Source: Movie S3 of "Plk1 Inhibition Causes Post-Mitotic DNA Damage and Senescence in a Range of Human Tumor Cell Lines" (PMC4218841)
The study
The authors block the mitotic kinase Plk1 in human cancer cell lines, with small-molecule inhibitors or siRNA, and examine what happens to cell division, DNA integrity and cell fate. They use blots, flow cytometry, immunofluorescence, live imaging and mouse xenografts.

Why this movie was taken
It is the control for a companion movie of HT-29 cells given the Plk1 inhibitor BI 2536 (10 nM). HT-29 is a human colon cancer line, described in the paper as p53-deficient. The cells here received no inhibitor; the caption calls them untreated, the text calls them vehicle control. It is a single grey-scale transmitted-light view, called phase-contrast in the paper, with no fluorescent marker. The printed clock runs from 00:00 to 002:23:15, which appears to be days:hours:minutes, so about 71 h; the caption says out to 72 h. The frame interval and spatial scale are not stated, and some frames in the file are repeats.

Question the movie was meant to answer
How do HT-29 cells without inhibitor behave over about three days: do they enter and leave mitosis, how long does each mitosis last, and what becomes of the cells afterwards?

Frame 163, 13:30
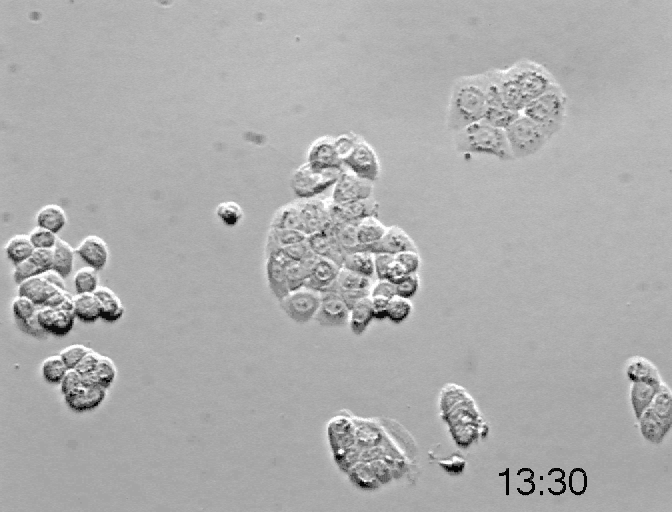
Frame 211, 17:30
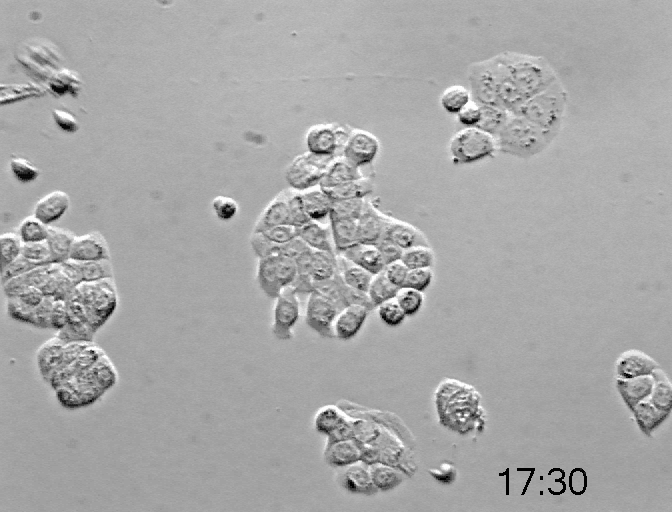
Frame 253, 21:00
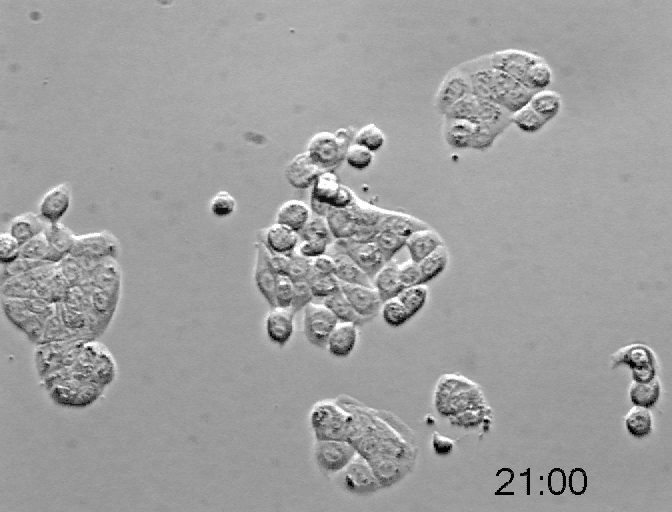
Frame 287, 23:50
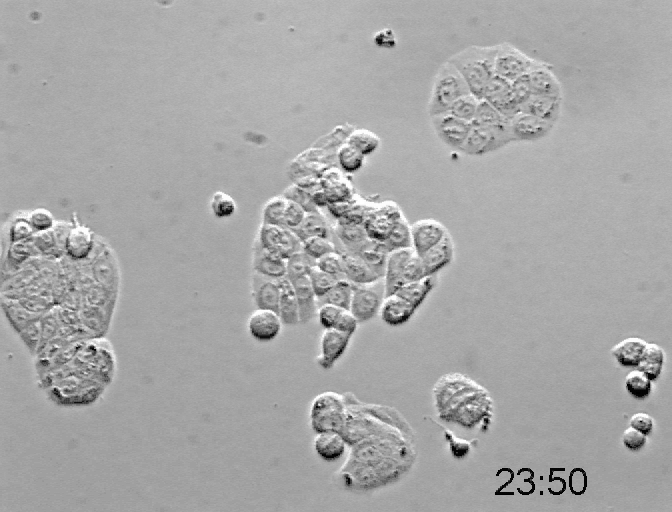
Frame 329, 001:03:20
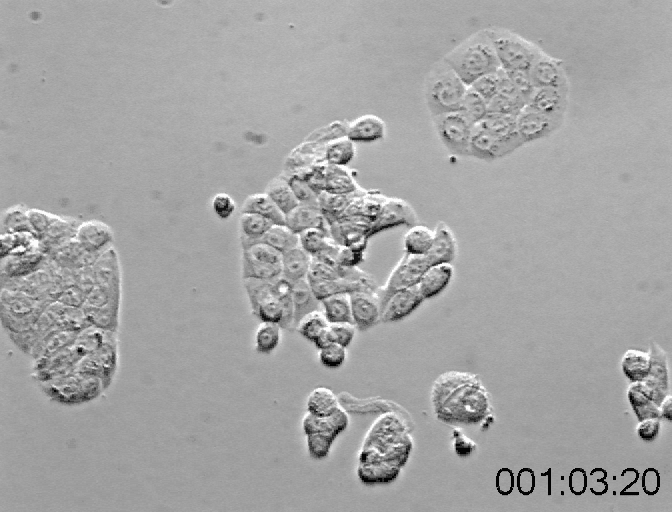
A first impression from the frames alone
A small lineage stays flat and apparently undivided for about 40 h, then its members round up one after another and mostly stay round. Seen: from about 08:00 to 002:01:15 the group is a disc-like, granular patch with a straight internal border and only about two or three outlined nuclei, while every large island divides repeatedly. One member then rounds by about 002:02:55 and never visibly cleaves. A second becomes a larger ball by about 002:15:15, and a third rounds and becomes two small bodies that do not respread. The notes describe the late balls but not the long interphase-like stasis before them. Inference: this may be one slow-cycling or damaged lineage, perhaps tetraploid given the large second ball, whose members share a defect in mitosis or adhesion. It would be an uninhibited cell family resembling the arrested rounding expected after Plk1 block. The founder was already abnormal (blebbed, with a dense body drawn from it), so an inherited earlier error is possible. An unseen division within the disc, or simple loss of attachment, is not excluded.

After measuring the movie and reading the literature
A botched division leaves two stalled giants
In an untreated colon cancer culture, one oversized cell split abnormally; one product died and the other two went about 47 and 59 hours without dividing, then rounded up and had still not divided when filming ended, while the third "relative" that did divide was really a newcomer from the next cluster.

This is one family in one movie, without a DNA marker, so its cause cannot be tested here. What it did can be followed closely.

Most HT-29 cells in this control round up, split within 20-60 minutes and spread again (about 14 chosen divisions). I did not survey the whole field for other lasting round cells, so I make no claim about how rare this family is.

The founder is larger than a normal mitotic cell (34-35 against about 28 px). At about 03:40 it forms at least three lobes, some merge again, and by about 08:00 there are three units. A multipolar, partly failed division fits, though ordinary division plus one hidden division remains possible.

The disc then shows no division in any kept frame from 125 to 351 or 391 to 533. One of its three products dies at about 29-31 h and stays as a corpse, which the first reader missed.

The third late 'member' is not family. A cell of the lowest cluster divides at 001:20:40, and one product lands on the disc. About 21 hours later it cleaves in about 30 minutes. It serves as an accidental control for the location, though its daughters are also slow to respread.

The two true survivors (2 of 2) behave differently. One rounds at 002:02:25 and stays uncleaved for 20 h 50 min; the other rounds 12 h later and stays uncleaved for 8 h 50 min, both until filming ends. They have about 1.5 and 2.1 times normal mitotic volume.

Are they alive? Late in the movie their interiors change between frames as fast as in dividing cells (0.55 and 0.53, against 0.28-0.60), unlike two corpses (0.90 and 0.97). Against this, the first ball's earlier windows changed more slowly (0.78, 0.86), although these were partly off centre. The test does not separate mitosis from a rounded interphase cell. The second ball's nucleus was still visible as it contracted, and neither shows a clear metaphase plate.

No other examined movie repeats the sequence; one untreated HCT116 giant rounds and bursts without dividing. The paper's text that I read and Figures 2, 3, 5, S1, S2 and S3 do not show it.

Non-dividing progeny after multipolar division are well known. What is left is one spontaneous HT-29 case with a two-day delay before both survivors round. It also cautions that lasting round cells can appear without Plk1 inhibitor.

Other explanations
1. Detachment or failed adhesion, not mitosis (about 15% for B1, 25% for B2). For: B2's nucleus is visible at f743 as it contracts; the immigrant's products also stay mostly round for over 5 h; early products of this family stayed round about 5 h. Against: island cells also contract just before rounding; B1 rounded while its neighbour stayed flat. A rounded interphase cell was not measured in the texture test, so this rival is not excluded.
2. One family with a shared defect in all late members (first reader): rejected for the third, an immigrant that divides; kept for 2.
3. Damaged or endoreduplicated founder with ordinary cleavage plus one unseen division before 08:00 (about 25%); same outcome.
4. Death in the rounded state (about 10%). For: B1's slow texture in early windows. Against: late B1 and B2 resemble dividing cells, not corpses.
5. Artefact: under 3%; neighbours divide normally in the same frames.

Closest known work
Nearest: PMC13267767 (opened). Same: in 158 HCT116 lineages after induced genome doubling, most daughters that died or arrested (65.8-73.7%) came from multipolar segregation. Left as new here: untreated HT-29, spontaneous, with a roughly 2-day undivided phase and then lasting rounding in both survivors of one family.
PMC2289843 (opened): spontaneous multipolar mitoses with longer metaphase; daughters not followed for days in the passages read.
PMC6721694 (opened): heat-induced, with rare failed cytokinesis in controls (0.3-0.4%).
PMC13325660 (opened): spontaneous tripolar mitosis with viable abnormal progeny.
PMC10380821 (abstract only): cell lines normally contain giant cells.

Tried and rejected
Hidden divisions in the disc: none in all kept frames f125-351 and f391-533. Dying body as a mitosis: too small and fragments. Third nucleus as a disc product: arrives from outside. First circle fit failed on touching cells. First texture test failed its own control, replaced by a check. Nuclear sizes compared only by eye. The isolated S4 cell left my crop and gives no duration.

